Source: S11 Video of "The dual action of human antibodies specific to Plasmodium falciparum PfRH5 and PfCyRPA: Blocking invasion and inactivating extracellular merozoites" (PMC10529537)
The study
The authors film live P. falciparum blood-stage parasites (clonal 3D7 line) with human red blood cells (erythrocytes) in culture. They test what monoclonal antibodies to two parasite proteins, PfRH5 and PfCyRPA, do to merozoites (the small forms released from an infected cell), to their entry into erythrocytes and to their later development.

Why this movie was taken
It belongs to the control condition, used to describe how merozoites behave before the parasite-specific antibodies are examined. The culture contains EBL 040 IgG at 400 µg/mL, a control antibody against Ebola virus that does not target the parasite. The caption concerns two merozoites and one erythrocyte. Single panel, greyscale, apparently transmitted light; no fluorescent marker is mentioned. The printed clock runs from 0.00 to 237.50 s, with a new image about every 0.5 s (many frames are duplicates); playback is 4x live speed. No scale bar; 256 by 256 pixels.

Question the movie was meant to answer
With the control antibody, what do the merozoites and the erythrocyte do over about 4 min, and do the position, movement or shape of each change?

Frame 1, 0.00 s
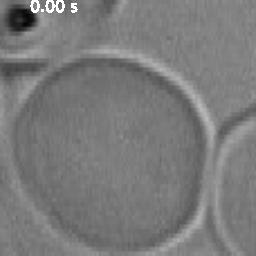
An uninfected-looking erythrocyte is at rest here, a potential host that no merozoite has visibly touched. It keeps an even, rounded outline, set by its membrane and underlying spectrin skeleton, and its haemoglobin-filled interior is uniform, with no dent or parasite. A neighbouring erythrocyte presses lightly against it. The compact, very dark body beyond its edge is probably haemozoin, the crystal left by haemoglobin digestion. It seems to lie within the curved outline of another cell, so it probably marks an infected cell that has not ruptured, and need not mark where any merozoites come from; I cannot resolve individual merozoites.

From other work, a released merozoite is about 1–2 µm long and stays invasive only for minutes. It attaches, often deforms the erythrocyte strongly, and turns its apical end to the membrane. PfRH5, held in a complex with PfCyRPA and PfRipr, then binds basigin, after which AMA1 and RON proteins form the moving junction through which an actin–myosin motor drives entry. The erythrocyte often shrinks into a spiky echinocyte afterwards, then may recover.

EBL 040 recognises an Ebola protein, so it should leave these steps intact. The movie therefore tests what two merozoites and their host do unblocked, including whether each merozoite that makes contact actually gets in, and gives the baseline for the anti-PfRH5 and anti-PfCyRPA antibodies.

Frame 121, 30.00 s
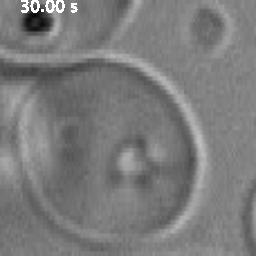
Merozoites have reached the erythrocyte, and it responds to contact by deforming and then relaxing. One arrives at the rim by about 1.5 s. From 4 to 7 s the membrane around it creases deeply and the outline is pulled in, cutting the cell's projected area by about 8%; by 10 s the cell is nearly round again, its spectrin skeleton having sprung back. In other work, such strong deformation often precedes successful entry (PMC4344246).

A second merozoite is distinct beside the first from 8 s, and the two separate. The first stays near the contact site and loses its bright core in steps, by about 12 s and again from 22 to 25 s, leaving a faint ring in place. That is probably entry, although a change of depth could dim it too. The second blurs out of focus, returns by 14 s, and crosses the host face toward the opposite rim, then along it, at about 2 µm per 5 s if the cell is 7–8 µm wide. That suggests actin–myosin gliding, though drift or rolling is possible. By 27 s it is back inward, and at 29–30 s the membrane around it puckers sharply, probably a fresh deformation before commitment. The host's projected area is about 10% smaller by 30 s, so something besides these brief creases is changing it; there are no spicules.

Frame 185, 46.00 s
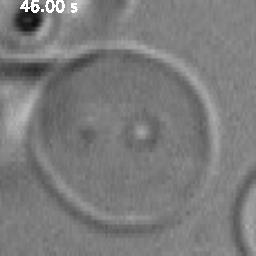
The travelling merozoite has stopped crossing the host and is now held at one place, while the erythrocyte relaxes. The puckered membrane around it at 30 s is gone within about a second, leaving a single round body with a dark rim. From 31 to 46 s it keeps roughly the same place within the erythrocyte even as the whole cell shifts, so it is probably anchored there, perhaps at a moving junction.

Its bright core then dwindles gradually, losing about 60% of its contrast between 34 and 46 s. That fits a merozoite being driven inward, somewhat more slowly than the 10–11 s average for internalisation in other work (PMC4344246), but the host's rim contrast also changes, so a focus shift could contribute. A faint dark spot about 2 µm away, where the first merozoite faded, keeps nearly constant spacing from it; this is probably that merozoite, already inside.

The host remains round and smooth, with no spicules yet, but its projected area is about 15% below the starting value. In other work the parasite's vacuole takes its membrane mostly from the erythrocyte, whose surface falls stepwise with each entry and which becomes more spherical at once (PMC8206130). Two entries could therefore explain a smaller outline, without showing that water has been lost.

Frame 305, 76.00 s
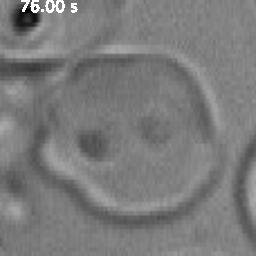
Both merozoites now look internalised, and the erythrocyte is beginning to respond. The travelling merozoite loses its bright core by about 49 s, leaving a small dark spot that almost vanishes at 56 s and returns by 61 s as a faint round body at about the same place. Its partner near the first contact side grows from a faint spot to a darker body, roughly 1.2 µm across if the cell is 7–8 µm wide. That suits two parasites settling into vacuoles at different depths, although focus could explain part of the contrast change, and pinching-off of the membrane is not resolved.

The host keeps narrowing while still nearly round: by 56–60 s its projected area is about 20% below the start. It then turns angular, and by 71–76 s one side is notched and the opposite outline flattened, without clear spicules. This slower change, unlike the brief contact deformation, is probably early echinocytosis; elsewhere it begins on average 31–38 s after internalisation ends (PMC4344246), which fits the first merozoite's probable entry by 25 s. Membrane drawn into two vacuoles may have prepared it.

Another merozoite-like body touches the rim near the pigmented neighbour at 56.5–57.5 s and leaves without denting it. Bright bodies gathering beside the notch, possibly more merozoites, could also be pressing there.

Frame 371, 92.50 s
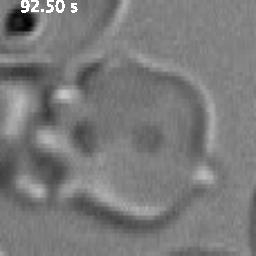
The erythrocyte is now clearly becoming an echinocyte, which strengthens the case that it has been invaded. From 79 to 84 s the shallow notch near the first contact side sharpens into an angular step, and by 87 s the host's own corner there has become a bright, blunt knob. By 90 s a second point juts from the opposite rim and the outline peaks near the pigmented neighbour; by 92.5 s more projections flank the notch. Because points arise far from the bright bodies beside the notch, pressing by those bodies cannot explain the whole change, though some bright spots there may still be merozoites or a neighbour's membrane.

Both dark bodies stay inside the cell, about 2.6 µm apart if the host is 7–8 µm wide, while its margin is reshaped, as expected of internalised parasites. The projected area is now roughly a quarter below its starting value. Membrane lost to two vacuoles would leave the cell more spherical, and an altered balance between bilayer and spectrin skeleton probably bends its surface into spicules. Potassium and water loss through the calcium-activated Gardos channel is a common proposal, but blocking that channel did not affect echinocytosis in other work (PMC8206130), and nothing here measures it.

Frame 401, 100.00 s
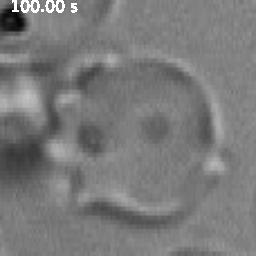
The erythrocyte is holding and elaborating its echinocyte shape while both parasites stay inside, so the deformation is persistent, unlike the contact wave that relaxed within seconds. By 94 s a new bright point marks the margin facing the pigmented neighbour, and it and the spicule on the opposite rim remain through 100 s. The membrane between them rounds out, while the side nearest the first contact stays scalloped. The host's body is now at its most compact, well over a fifth smaller in projected area than before invasion. Most of that loss came before the spicules, so the crenation itself probably reflects a changed membrane–skeleton balance in a cell already made more spherical; projected area alone cannot show whether volume was lost.

Both dark bodies keep their spacing, about 2.7 µm on the assumed scale, as the host shifts and their axis tilts about 10°. The rim spicule shifts in the same sense, so the cell is probably turning slightly and carrying them passively; neither parasite appears to glide.

A bright body outside the notch blurs and fades after 97.5 s, with no third body appearing inside; leaving focus is likelier than entry.

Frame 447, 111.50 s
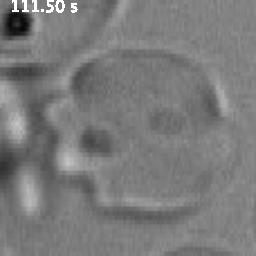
The erythrocyte remains echinocytic, but its projections are being remodelled rather than held in place. The point facing the pigmented neighbour flattens by about 106 s. The spicule on the opposite rim stays distinct until then, dims by 108–109.5 s and becomes a broad, faint bulge by 111.5 s. On the first-contact side, two blunt lobes enlarge and the step beside them deepens. The overall deformation therefore lasts while single spicules come and go. Bending stress is probably being redistributed through the membrane and spectrin skeleton, although rolling could also carry a spicule out of focus. The outline spreads a little as the spicules subside, yet its projected area stays more than a fifth below that of the uninvaded cell, so the earlier loss is not being undone.

Both parasites stay inside. The travelling one becomes fainter and more oval, and their spacing grows to roughly 3 µm on the assumed scale; tilting or host stretching explains this more readily than active movement. The bright bodies beside the lobes shift outside the host, with no visible entry.

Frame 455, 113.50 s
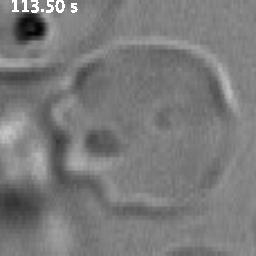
The erythrocyte is still echinocytic, with its sharpest deformation concentrated on the first-contact side, where both lobes and the step persist. The opposite bulge briefly sharpens into a blunt corner at 112.5 s, then rounds again. Its margin is therefore still shifting between shapes, probably as the spectrin-supported membrane adjusts, although a small tilt could also contribute. The host remains about the same width.

Both parasites stay inside. The travelling one changes from a faint oval to a small dark spot with a hint of a surrounding ring, probably because a different depth is in focus; two seconds is too little to infer development into a ring stage. The spot lies toward its partner, roughly 2.8 µm away on the assumed scale, so the earlier widening to 3 µm was at least partly uncertainty in locating this faint body.

Between 112.5 and 113 s the bright and dark bodies outside the lobes rearrange abruptly while the pigmented cell also shifts, suggesting drift or jostling rather than gliding or a new entry.

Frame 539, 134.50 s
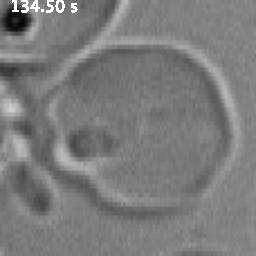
The erythrocyte's deformation is easing. Between 113.5 and about 120.5 s, both first-contact lobes and the step beside them stay prominent. At 124 s the opposite side is angular as the outline skews, probably because of tilting or bending. From 127.5 s the hollow between the lobes shallows, and by 134.5 s that side is smoother and the far margin more evenly curved. The membrane and spectrin skeleton are probably redistributing stress. With width almost unchanged, this is partial shape recovery without evident swelling, though rotation could hide some projections.

The parasite near the first-contact side remains inside. Its dark oval resolves into a rounded, paler-centred part with a smaller dark spot beside it, which could reflect turning, early shape change or a different focal depth; it does not establish division. The travelling parasite alternates between spot, arc and faint ring, then nearly disappears in place, more likely from changing depth than exit. An elongated two-part body becomes distinct outside after 131 s, possibly merozoites or schizont remnants, without entering.

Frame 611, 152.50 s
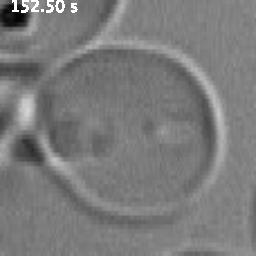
The erythrocyte has largely recovered its rounded shape while still carrying its parasites. The angular far margin softens by about 143 s. The first-contact lobe and step flatten mainly after that, leaving a nearly smooth curve by 152.5 s. Recovery reaches both sides, but the projected area stays about 20% below that of the uninvaded cell, so it probably reflects rebalancing of membrane and spectrin skeleton rather than swelling; rotation could still hide small spicules. The visible crenation has eased about a minute after its peak, sooner than the 5–10 min usual in other work (PMC4344246), but the starting outline has not returned and this may be only a lull.

The travelling parasite reappears inside as a small dark spot beside a paler patch, distinct from 146 s, so its earlier disappearance was not exit. The two dark parts near the first-contact side separate from roughly 1.2 to 1.5 µm on the assumed scale and fade. One parasite may be flattening or changing shape in its vacuole: in other work newly entered parasites turn amoeboid, usually after 5–20 min (PMC12116788), so about 2 min would be early. Turning or focus remains possible, and this does not show division.

The outside body compacts or tilts and comes to rest against the host without visibly denting or entering it.

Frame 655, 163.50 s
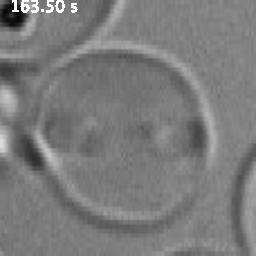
The erythrocyte's recovery is not steady: its margin is deforming again at two opposite places while both parasites stay inside. A dark patch appears just inside the far rim at about 157 s and strengthens by 162–163.5 s, with no merozoite seen arriving there. It is therefore probably a fold or a spicule seen end-on, although a local tilt could add to it, and a spreading edge of the travelling parasite cannot be excluded because its paler patch lies between. On the first-contact side, the smooth curve becomes a blunt corner with a straighter flank. The host narrows by roughly 5% but lengthens slightly across that axis, so its projected area is unchanged, suggesting renewed membrane–skeleton bending rather than further loss.

The travelling parasite remains a small dark spot beside a paler patch, which brightens and then dims, probably with depth. Its partner's two dark parts persist faintly, without evidence of division. Outside, the bright bodies shift away from the host while a dark body stays against its corner; none visibly enters.

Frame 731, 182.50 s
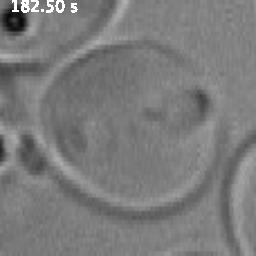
The erythrocyte turns within its own plane while staying deformed, carrying both parasites with it. From about 170 to 182.5 s, the dark patch at the far rim and the travelling parasite's spot both swing by roughly 20° toward the pigmented neighbour's side, while the partner shifts the opposite way on the first-contact side. This shared rotation points to passive transport rather than gliding. The patch also keeps about 2 µm from the spot on the assumed scale, so it is probably a host fold or blunt spicule rather than a passing focus effect.

Deformation is moving away from the first-contact side, whose corner relaxes into a smooth curve by 176–182.5 s. The patch sharpens into a crescent with a step beside it, and the adjoining margin flattens, probably through membrane–skeleton bending. The partner's two parts merge into one faint patch, further weakening any reading of division. The outside body stays put as the host turns, so it is probably not firmly attached, and it does not enter.

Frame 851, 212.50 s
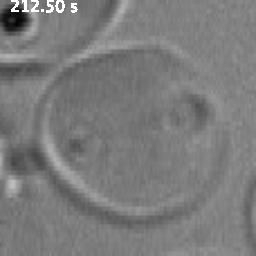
The erythrocyte stays deformed mainly at its far rim, and that deformation is now softening. The fold there is darkest at about 187.5 s, with the adjoining margin pulled straight, then grows weaker and more diffuse by 202.5–212.5 s. The host gets no smaller, so its membrane and spectrin skeleton are probably relaxing locally; tilt could also dim the fold.

Both parasites remain inside. The partner's faint patch sharpens into a compact spot by 192.5 s, later with faint rings around it, probably as focus changes. The travelling parasite stays about 2 µm from the fold until 202.5 s, then between 207.5 and 212.5 s a small ringed spot appears only about 1 µm away, where its paler patch lay. This could be another part of the same parasite coming into focus, or a real shift or shape change; it does not prove movement or ring-stage development.

Outside, the two-part body pivots end-on with one end beside the host, suggesting loose contact at most, without denting or entering it.

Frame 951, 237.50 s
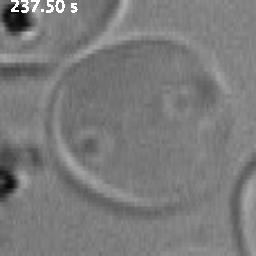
The erythrocyte ends nearly round, still carrying both parasites and a weakened rim deformation. The far margin is smooth at 217–221 s, angular at 225–229 s, smooth at 233 s and flattened again at 237.5 s. The fold fades, so the membrane and skeleton are probably relaxing unevenly, although tilt contributes. The projected area is steady but still about 20% below that of the uninvaded cell, so shape has recovered more than outline size, as expected if membrane stays locked in two vacuoles; volume loss is neither shown nor excluded.

The parasites hold about 4 µm spacing on the assumed scale while the cell rocks, then swings by nearly 20° after 233 s. They are probably carried passively. The ringed spot persists about 1 µm from the fold, so it was not a passing focus effect. It may be the travelling parasite relocated or reshaped, but its continuity with the earlier spot remains uncertain.

The host finally pulls clear of the two-part body without tugging it, so no firm attachment remains. A very dark, pigment-like body lies beyond that body from about 227 s, possibly a haemozoin remnant of the source schizont. With the control antibody, then, both merozoites probably entered, and the host deformed, remodelled and only partly recovered.

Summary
The erythrocyte is deformed first by merozoite contact, then more slowly after probable entry. It is rounded and apparently uninfected at 0 s. One merozoite reaches it by 1.5 s and creases it from 4 to 7 s; the membrane relaxes by 10 s. This merozoite stays near the contact and fades by 25 s. A second, distinct from 8 s, crosses the host, puckers it at 29–30 s, is held from 31 s and loses its bright core by 49 s. Two dark bodies then persist within the host outline, probably internalised. In other work, PfRH5–PfCyRPA–PfRipr binds basigin before a moving junction forms and actin–myosin drives entry; none of these molecules is visible here.

The host's projected area falls by about 20% between roughly 18 and 60 s, spanning both probable entries, while it is still nearly round. It then turns angular, is notched by 71–76 s, bears projections by 87–100 s, and stays lobed at 113.5 s. It smooths by 152.5 s, deforms again from about 157 s, and ends nearly round but still about 20% smaller in outline.

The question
The movie answers this largely, but not fully. Position and movement change clearly: one merozoite crosses the host while its partner stays near the contact site. Inside, the two dark bodies turn with the cell, yet their spacing grows from about 2 µm at 46 s to about 4 µm at the end on the assumed scale, if they are the same two bodies. Their appearance changes from bright bodies to dark, two-part or ringed spots, but true shape change cannot be separated from focus. The erythrocyte changes shape briefly at 4–7 and 29–30 s, then persistently from about 60 s, with incomplete recovery at 237.5 s. Entry of both is probable, since the bodies persist within the outline, but membrane sealing is never resolved. One control recording cannot show what the anti-parasite antibodies change.

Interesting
1. The area loss comes before crenation and outlasts it. In other work, vacuole membrane comes mostly from the erythrocyte, whose surface drops stepwise with each entry, and blocking the Gardos potassium channel did not affect echinocytosis (PMC8206130). Membrane uptake is thus a good candidate, perhaps with rounding or water loss. I am fairly sure of the area change, not of its cause. Three-dimensional imaging of labelled membrane with volume measurement would separate these.

2. The far-rim fold, seen from about 157 s, rotates with the host and outlasts the first-contact lobes; at the end a ringed spot lies about 1 µm from it. A local skeletal defect near a parasite, or a spreading parasite itself, could produce it, or this could be coincidence. Confidence is low to moderate. Labelled membrane, spectrin and parasites would test it.

3. One merozoite travels before settling while its partner stays put. It may be gliding to a more favourable site, or rolling. I am fairly sure of the displacement, not its cause. Cytochalasin D and tracking of apical orientation would test for actin-driven movement.

